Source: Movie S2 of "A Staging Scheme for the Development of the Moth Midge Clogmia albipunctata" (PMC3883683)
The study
The authors describe the life cycle and embryonic development of the moth midge Clogmia albipunctata, a non-drosophilid fly, using time-lapse films of live embryos and images of fixed ones, to build a staging scheme that can be compared with Drosophila melanogaster.

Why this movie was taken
It is a close view of early development, captioned as covering the blastoderm stage, used for timing and subdividing that period. Eggs were dissected from females and activated by osmotic shock. The embryo is unlabelled, with its transparent chorion left on, in a little water under 10S voltalef oil at 25°C. Transmitted-light DIC, 20× objective, single panel; there are no fluorescent markers. Lateral view: anterior left, dorsal up. Parts of neighbouring embryos show at the edges. One frame per minute; the printed clock runs from 187 to 503 min, probably counted from egg activation (the caption does not say). Scale bar 100 µm.

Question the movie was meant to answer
What changes in nuclei, membranes and embryo shape can be seen in a live embryo over this period, and when does each occur?

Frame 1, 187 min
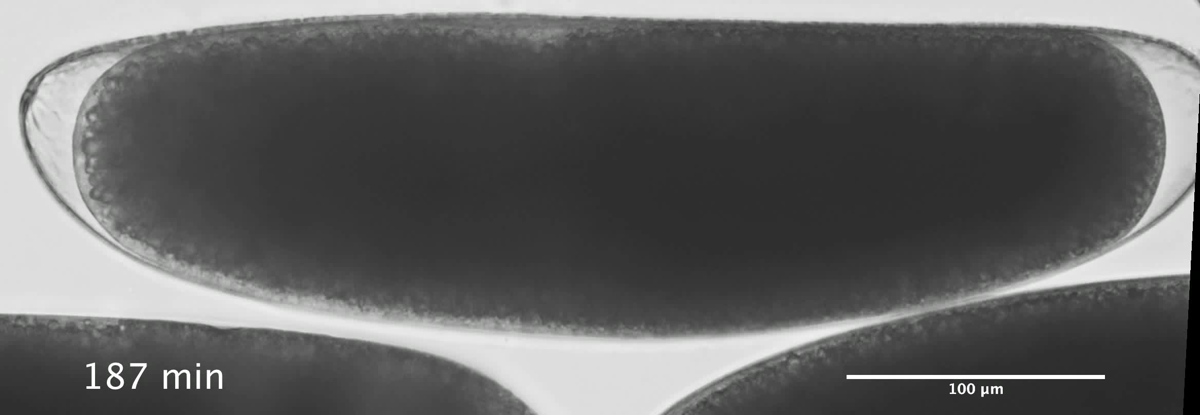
The embryo is still a syncytium, one large cell in which nuclei share a common cytoplasm. It is about 420 µm long and packed with yolk so opaque that only the rim can be read. In Drosophila and other flies, early nuclei divide in rapid, near-synchronous cycles without cytokinesis, and microtubules and actomyosin help move most of them to the yolk-poor cortical cytoplasm, the periplasm. There they divide a few more times, and membrane then grows inward between them to make an epithelium that gastrulates. Drosophila also buds off germline pole cells early, but Clogmia lacks maternal germ plasm, and its nanos-expressing germ-cell candidates have been found only from the cellular blastoderm (PMC6783274), so early pole cells need not appear. The film asks when the visible parts of this sequence occur, with no label, so nuclei should show only as clearer patches displacing yolk granules.

At 187 min the periplasm is a thin, uneven rim, with granular yolk reaching almost to the plasma membrane. I can resolve no regular row of nuclei and no membrane furrows; the posterior surface is smooth. The embryo is therefore probably just before, or at the start of, the syncytial blastoderm, though nuclei may already lie hidden beneath the granules. At both poles the egg surface stands away from its envelope, leaving fluid-filled spaces where surface buds would be easy to see.

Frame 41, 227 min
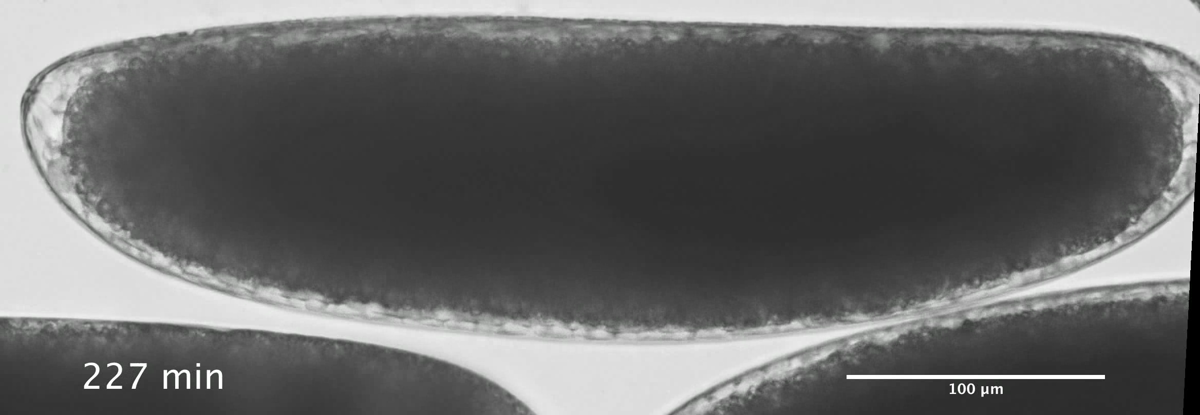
The embryo is building its syncytial blastoderm, and the nuclei probably divide once at the surface while it forms. Until about 200 min the egg only draws back slightly from its envelope at both poles, probably a cortical contraction. By 207 min clear patches roughen the anterior and ventral rim while the posterior cap is still nearly smooth; by 214 min it too bulges. This supports the earlier reading that the embryo began just before this stage. From about 210 to 218 min the ventral clear patches are separate mounds roughly 19 µm apart, probably one nucleus with its cytoplasm each. From about 221 min they flatten and spread into streaks along the surface, as expected if nuclei enter mitosis and the somatic buds over them collapse.

By 227 min the streaks have merged into a nearly continuous clear layer, about 6–7 µm deep ventrally and thicker at the poles, which surrounds the yolk and has largely filled the polar spaces. In Drosophila, arriving nuclei raise actin-rich somatic buds, which could explain the lumpy surface. The bulges at the two poles look alike, so the posterior ones are probably somatic buds too rather than pole cells. I see no regular inward furrows.

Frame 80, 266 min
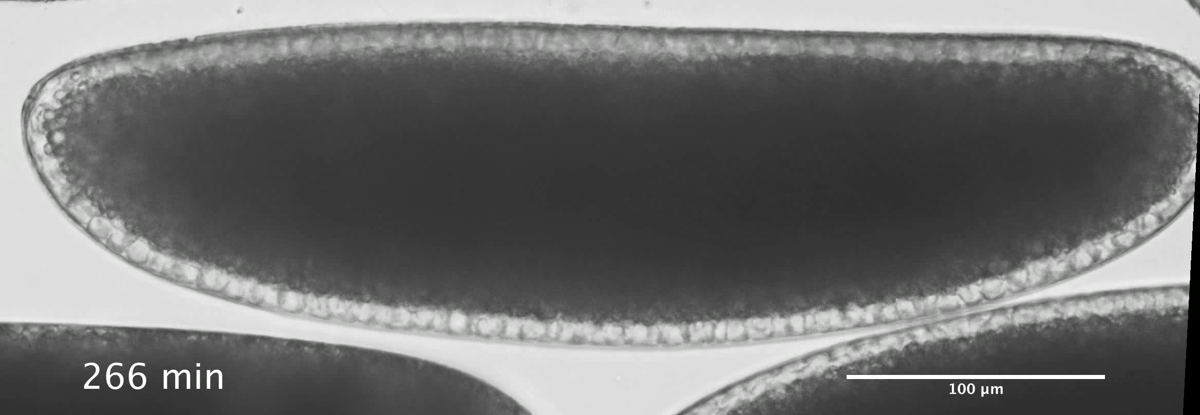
The syncytial blastoderm probably goes through another round of nuclear division here, then settles into a more orderly interphase. At 233 min rounded clear units line the ventral periplasm about 13–14 µm apart; the earlier mounds were about 19 µm apart, so the flattening from 221 min probably was a division. By 247 min they have flattened into streaks, and yolk granules have surged to the anterior pole, thinning the clear cap there. By 253 min the yolk has drawn back and a row of units returns, growing rounder and clearer through 266 min. In Drosophila, syncytial mitoses break down nuclear envelopes, flatten the somatic buds and accompany cortical contractions and yolk movements, which would explain this loss and recovery.

By 266 min the units lie about 10–10.5 µm apart. Doubling nuclei on a fixed surface should shrink their spacing by about 1.4-fold, and each of these two steps comes close, although single divisions cannot be followed without a label. The clear layer is about 9–10 µm deep ventrally, and its units, now showing dorsally too, are probably nuclei with their surrounding cytoplasm. The faint lines between them could be bud borders or shallow furrows; no membrane front is clearly advancing inward, so cellularization is not established.

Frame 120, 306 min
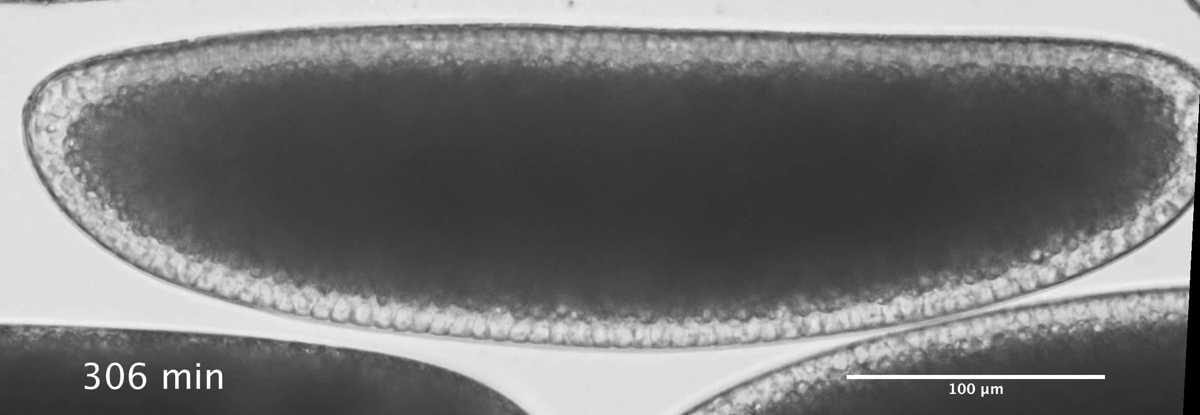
The syncytial blastoderm probably passes through another mitosis and enters a more crowded interphase. The rounded cortical units persist at 273 min, but by 277 min those in the anterior third begin to flatten into streaks, and by 280–281 min those at midlength have followed, while yolk lies closer to the posteroventral surface. This short lag suggests that division sweeps from anterior toward the middle rather than striking everywhere at once. Units begin to reappear by 286 min and form a regular row by 293 min. This repeats the loss and recovery around 247 min, so the spacing is roughly 30 min, supporting the reading of successive nuclear cycles.

By 306 min the ventral units lie about 8 µm apart, against about 10.5 µm at 266 min. That is close to what a doubling of nuclei at the surface would produce, though I cannot follow individual divisions. The clear layer is also deeper, about 11 µm ventrally and more at the anterior pole, as yolk retreats inward. The units are becoming slightly taller than wide, with sharper borders. Shallow furrows could explain this, but no continuous membrane front is visible.

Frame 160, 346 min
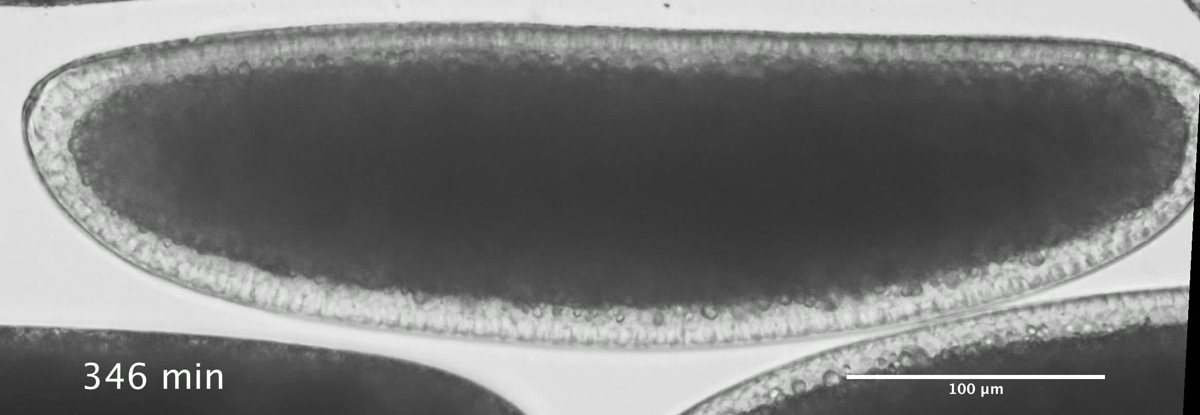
The syncytial blastoderm probably goes through one more nuclear division, which sweeps from anterior to posterior. Rounded units persist through 322 min; a refocus at 323 min then softens the whole cortex, so blurring alone is not evidence of mitosis. After it, the units flatten and a dark streak detaches beneath the surface, first in the anterior third at about 327–329 min, then at midlength by about 331–334 min, and near the posterior pole at about 334–336 min. This lag, longer than the 3–4 min seen around 279 min, suggests a mitotic wave travelling posteriorly; such waves are known in Drosophila. The cycle has lengthened to roughly 50 min, as late syncytial cycles do in Drosophila. Yolk also draws back from the anterior pole and crowds the posterior one, probably through cortical contraction.

By 346 min the ventral units return as a tight palisade, about 5–5.5 µm apart, in a clear layer roughly 14–15 µm deep. Narrower units fit another doubling, and their elongation could mark early cellularization. The fine lines between them may be furrows, but I see no continuous membrane front.

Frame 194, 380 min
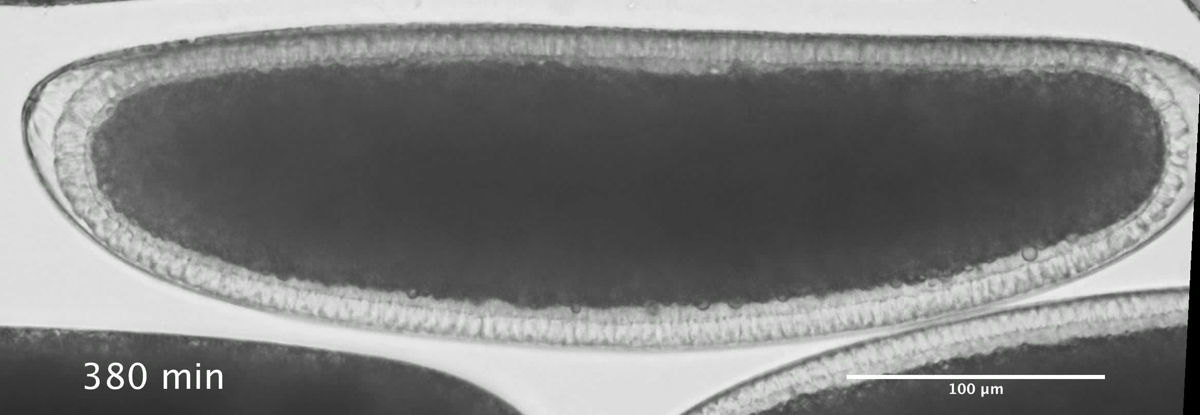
The embryo is now probably cellularizing: membrane grows inward between the nuclei, turning the syncytial blastoderm into an epithelium. The ventral palisade persists throughout, with no new loss of units like the one around 327–336 min, and its lateral borders sharpen and lengthen. From about 350 min a fine line parallel to the surface underlies the row, with a strip of clear cytoplasm between it and the yolk. It lies 10–11 µm deep ventrally and sinks by less than 1 µm in the next 30 min. It could be a furrow front advancing very slowly, where actomyosin gathers in Drosophila, but a nearly fixed depth fits equally well a boundary between cytoplasmic layers or the level of the nuclear bases. The long interphase makes the 327–336 min division the likely last before cellularization. Clogmia, like Drosophila, has 14 cleavage cycles before gastrulation (PMC3897886), so this is probably cycle 14.

The yolk edge becomes smoother, and the embryo withdraws from its envelope, first at the anterior pole from about 357 min, then posteriorly. Cortical tension is a plausible cause.

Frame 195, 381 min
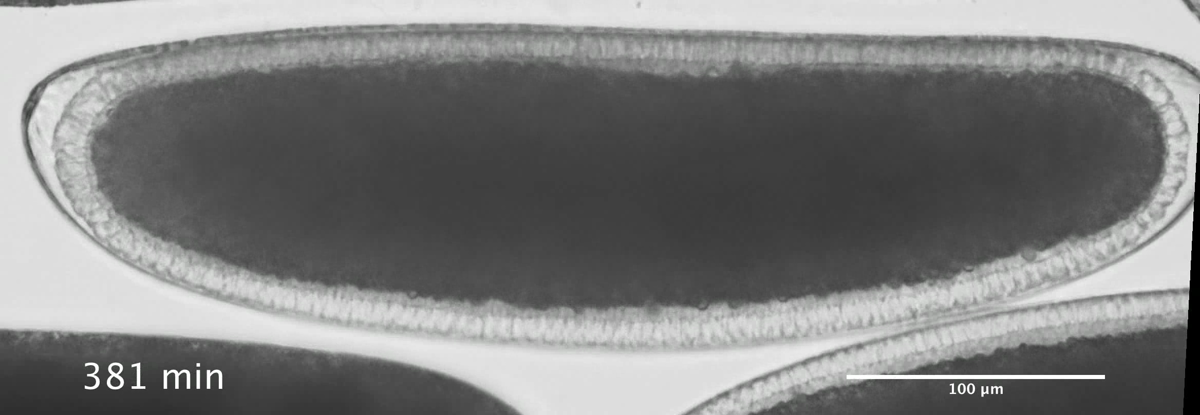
The embryo shows no clear developmental change in this minute and is probably still cellularizing. The focus has shifted: the rounded inclusion at the posteroventral yolk edge, probably a lipid or yolk droplet, loses its sharp rim without moving, and the neighbouring embryo changes contrast too. The altered sharpness of the palisade therefore cannot be read as furrow growth.

The new focal plane does help test the suspected furrow front. The line under the ventral palisade is still traceable in places, roughly 10 µm deep, and the neighbour has a similar line about 9 µm below its surface. That makes a real boundary more likely than a focus artefact. In the neighbour, however, the line also separates clear columns from a greyer, yolk-poor basal strip, so it could still be a border between cytoplasmic layers, or the level of the nuclear bases. Steady inward movement over the coming minutes would favour advancing membrane.

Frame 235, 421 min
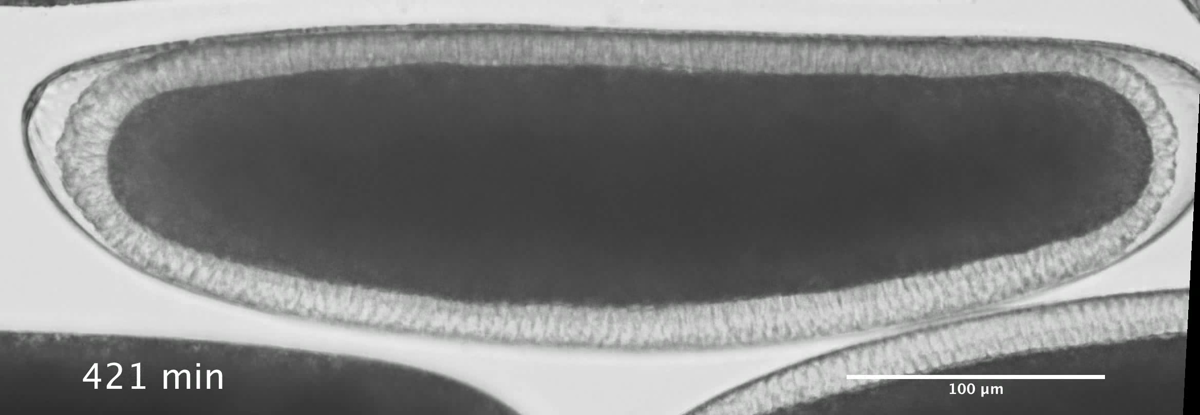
The embryo is probably bringing cellularization close to completion, with membranes extending inward until the cortical units become tall columns reaching almost to the yolk. The neighbour shows this best: from about 386 min a new line separates from the stationary one about 9 µm deep and moves inward, to about 13 µm at 400 min and near the yolk by 414–416 min, consuming the greyer basal strip until no strip remains at 421 min. This movement, roughly 0.2 µm/min, is what an advancing furrow front predicts, though nuclear elongation may contribute. The older line stays behind at 9–10.5 µm, so it may instead mark the nuclear bases or a cytoplasmic border.

In the main embryo the line under the ventral palisade also starts to sink from about 385 min and meets the yolk edge at about 410 min, speeding up from about 0.1 to 0.3 µm/min. A nearly stationary phase followed by faster ingression resembles the slow and fast phases of Drosophila cellularization. The ventral layer is now about 17 µm deep and its yolk margin smooth. The anterior layer thickens from about 14 to 18 µm, but the posterior cap remains nearer 10 µm, with rounder units. The embryo also withdraws further from its posterior envelope. Whether the cells have closed basally is unresolved, and no gastrulation fold is visible.

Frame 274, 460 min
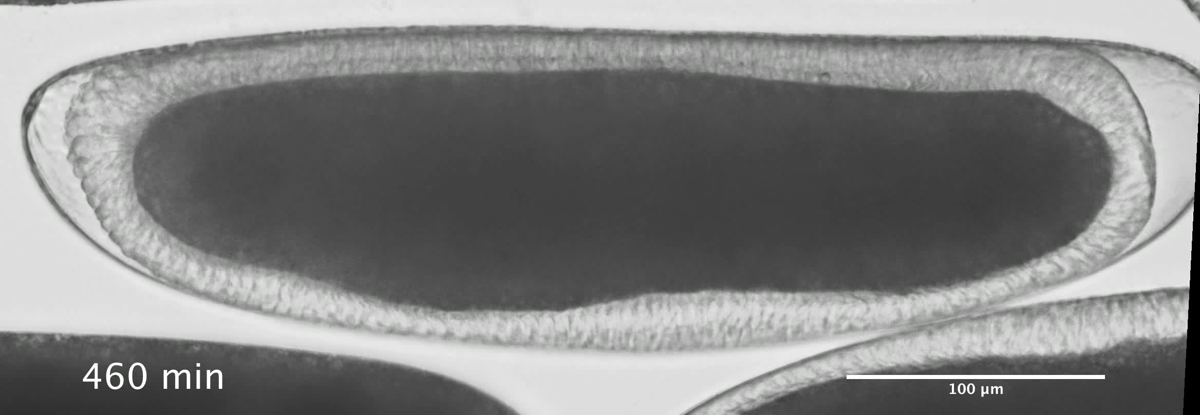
The embryo is probably passing from cellularization into early gastrulation: a nearly uniform epithelium is giving way to regional differences in cell height and arrangement. Gradual change until about 441 min is followed by rapid posterior reshaping. The posterior layer thickens from about 10 to 17 µm, mainly after 447 min, its lumpy surface smooths, and the embryo withdraws from the envelope. At 453 min a thin crescent overlaps taller columns at the posteroventral pole, suggesting a fold or sliding cell layer; pole cells remain unidentified.

Ventrally, the layer thins to about 12 µm toward the anterior but reaches about 23 µm just behind midlength, with an abrupt step by 460 min. The ordered palisade becomes finer and more slanted, as expected if cells change shape and crowd. Mesoderm internalization along the ventral midline, known in Drosophila, could explain the thickening, but this lateral view shows no furrow. Yolk displacement or slight rotation could contribute. The anterior layer also deepens, to about 24 µm, as the yolk mass shortens.

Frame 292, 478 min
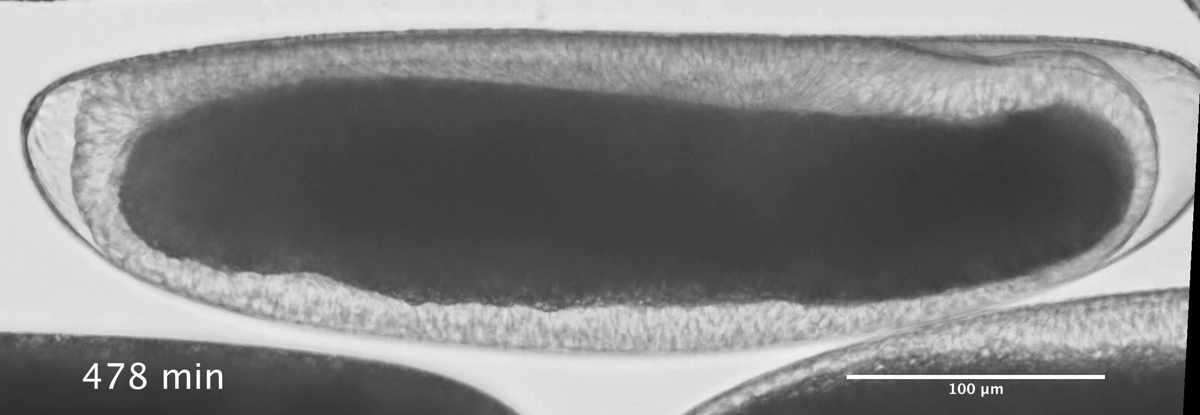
The embryo is now gastrulating, and its posterior tissue is probably starting germband extension. The thick columnar patch at the posterior pole shifts onto the dorsal side, leaving the pole and posteroventral epithelium thin; the pole falls from about 17 to 8–9 µm. From about 466 min the posterodorsal surface flattens and leaves the envelope, and by 472–478 min it sinks into a shallow depression whose front edge advances anteriorly. Just ahead, dorsal cells fan out and the layer deepens from about 17 to 28 µm, consistent with crowding or bending. In Drosophila, the posterior plate carrying the pole cells tilts and moves dorsally this way, driven by apical constriction and germband intercalation. Neither process is resolved here, nor are pole cells.

Ventrally, the step at midlength softens while thick tissue extends anteriorly and its yolk-facing edge turns ragged. Mesoderm internalization is possible, though no furrow is visible. The anterior layer thins again to about 17 µm as the yolk lengthens, so its earlier thickening was transient.

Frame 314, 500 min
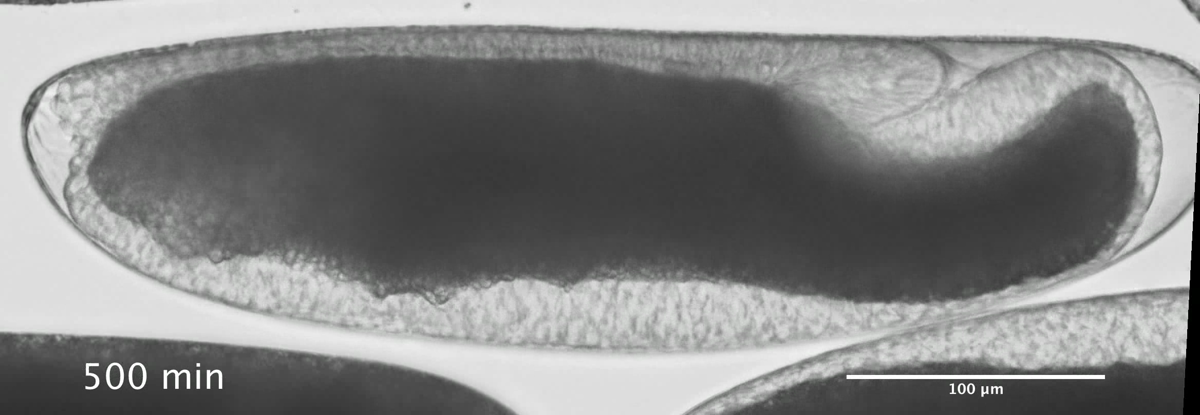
The posterior germband is plunging into the yolk while dorsal tissue folds back over it, turning the depression into a true invagination. By 485 min it is a distinct trough, by 493 min a steep V about 25 µm deep. Its floor keeps moving anteriorly, whereas the front lip rounds up and shifts posteriorly from 493 to 500 min, closing the deep cleft to a line. The trough wall stays columnar and presses a bowl into the yolk, so the whole epithelium is bending. Apical constriction and pushing by the extending germband are both plausible. The lip may be an early amnioserosal fold: in Clogmia and other lower flies, dorsal or anterodorsal blastoderm folds over the germband to make a serosa and an amnion (PMC9574642).

Displaced yolk probably moves forward: the anterior layer thins from about 17 to 8 µm and the mid-dorsal epithelium roughly halves. Cells at the anterior surface also round up; some may be dividing, since the Clogmia head has a double layer of nuclei in early gastrulation (PMC12527943). No cephalic furrow, the transverse head fold of Drosophila, appears. The mid-ventral layer instead thickens from about 18 to 26 µm, consistent with mesoderm internalization, though no ventral furrow can be seen.

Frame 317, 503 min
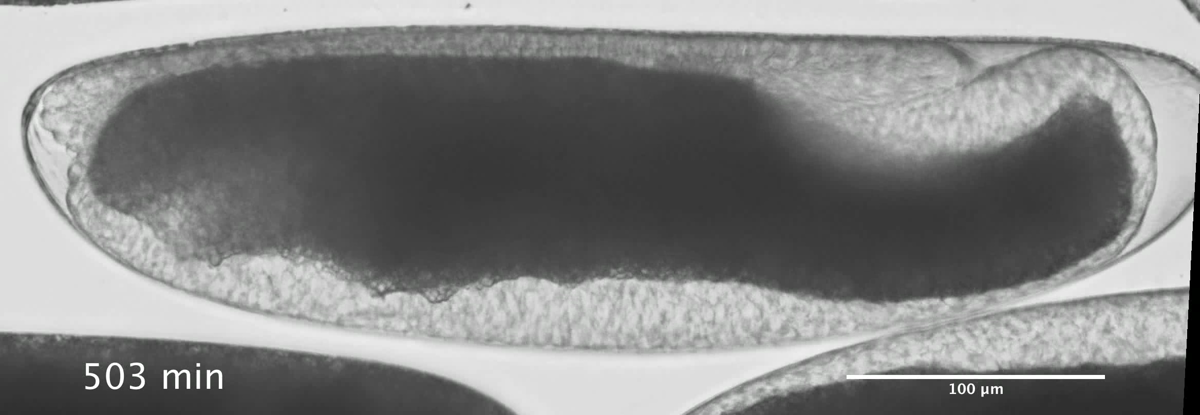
The germband keeps pushing under the dorsal fold and the cleft closes further, so gastrulation is still running when the film ends. In three minutes the front of the invaginated tissue moves about 10 µm anteriorly, displacing the dorsal yolk edge, while the opening at the surface shifts about 10 µm posteriorly, leaving a small notch. These opposite movements support a fold covering an advancing germband. Its identity as amnioserosal fold remains probable rather than shown. The deep cleft line fades, as if the apposed surfaces are now pressed together, though a slight focus change could also hide it.

Yolk also retreats about 5 µm from the posterodorsal tip as clear tissue there thickens, consistent with crowding where the germband bends around the pole. The mid-ventral layer stays near 26 µm. A paler patch grows in the anteroventral yolk; internalized cells or thinned yolk could explain it. Neither a ventral furrow nor pole cells were resolved in this film.

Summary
A fly egg first multiplies nuclei in shared cytoplasm, then partitions its surface into an epithelium and folds it. At 187 min this embryo was yolk-filled, with only a thin, uneven periplasm. Clear cytoplasm, probably carrying nuclei, built a nearly continuous cortical layer by 227 min. Cortical units flattened and returned closer together around 221–227, 247, 279 and 327–336 min; their ventral spacing fell from about 19 to 13.7, 10.5, 7.8 and 5.5 µm, close to the 1.4-fold step expected from each doubling. Clogmia has 14 cleavage cycles before gastrulation (PMC3897886), so these were probably mitoses 10–13. In the long interphase that followed, a line under the palisade stayed near 10–11 µm deep from about 350 to 385 min, then an inward-moving front reached the yolk by about 410 min in this embryo and 414–416 min in its neighbour, suggesting that cellularization was almost complete. From about 447 min the epithelium became regionally different. Thick posterior tissue moved dorsally by 478 min, sank into the yolk by 493 min and was still advancing anteriorly beneath a dorsal fold at 503 min. Cortical tension, cell-shape change and germband extension could drive this reshaping, but none was measured.

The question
The movie answers much of it. Shape changes are clear: clear cortex forms at 207–227 min, the epithelium becomes regionally uneven at 447–460 min, and posterior tissue invaginates at 485–503 min. Nuclear timing is indirect but consistent: four losses and returns, each with closer spacing, suggest four surface divisions about 25, 32 and 50 min apart; earlier ones are hidden by yolk. Membrane timing is also inferred: palisade borders from 346 min, a nearly fixed line to about 385 min, then ingression to 410–416 min support slow and fast phases of cellularization, but do not show when cells close. No early pole cells were seen, which agrees with the absence of maternal germ plasm in Clogmia (PMC6783274). When germ cells form, and whether there is a ventral furrow, remain unanswered.

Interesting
1. The dorsal lip shifts posteriorly while the invaginating germband moves anteriorly (493–503 min). In the companion film of another whole embryo a similar lip travels on around the posterior pole at about 515–522 min, leaving a separate outer layer over the germband by 529 min. This fits the fold that makes serosa and amnion in Clogmia (PMC9574642). I am sure of the movements, fairly sure of the fold, less so of which tissue forms its edge. Membrane-labelled live imaging plus *zerknüllt* in situ hybridization could test it.

2. Units flatten anteriorly before the middle in at least two cycles: about 277 then 280–281 min, and about 327–329 then 331–334 min, with the posterior end last. A mitotic wave could explain this; confidence is moderate, because this is one embryo and a refocus falls just before the last wave. Labelled histone and a Cdk1 activity sensor, filmed in several embryos, would show whether mitosis travels posteriorly.

3. The mid-ventral layer thickens to about 26 µm with a ragged yolk edge, without a visible furrow. Mesoderm might enter by individual cell ingression with only a shallow groove, as in the midge Chironomus riparius (PMC5042651), but yolk displacement could contribute and lateral view could hide a furrow. The thickening is clear; its cause is uncertain. Cross-sections stained for *twist* or *snail* transcripts and membranes, plus ventral light-sheet imaging, would separate these.

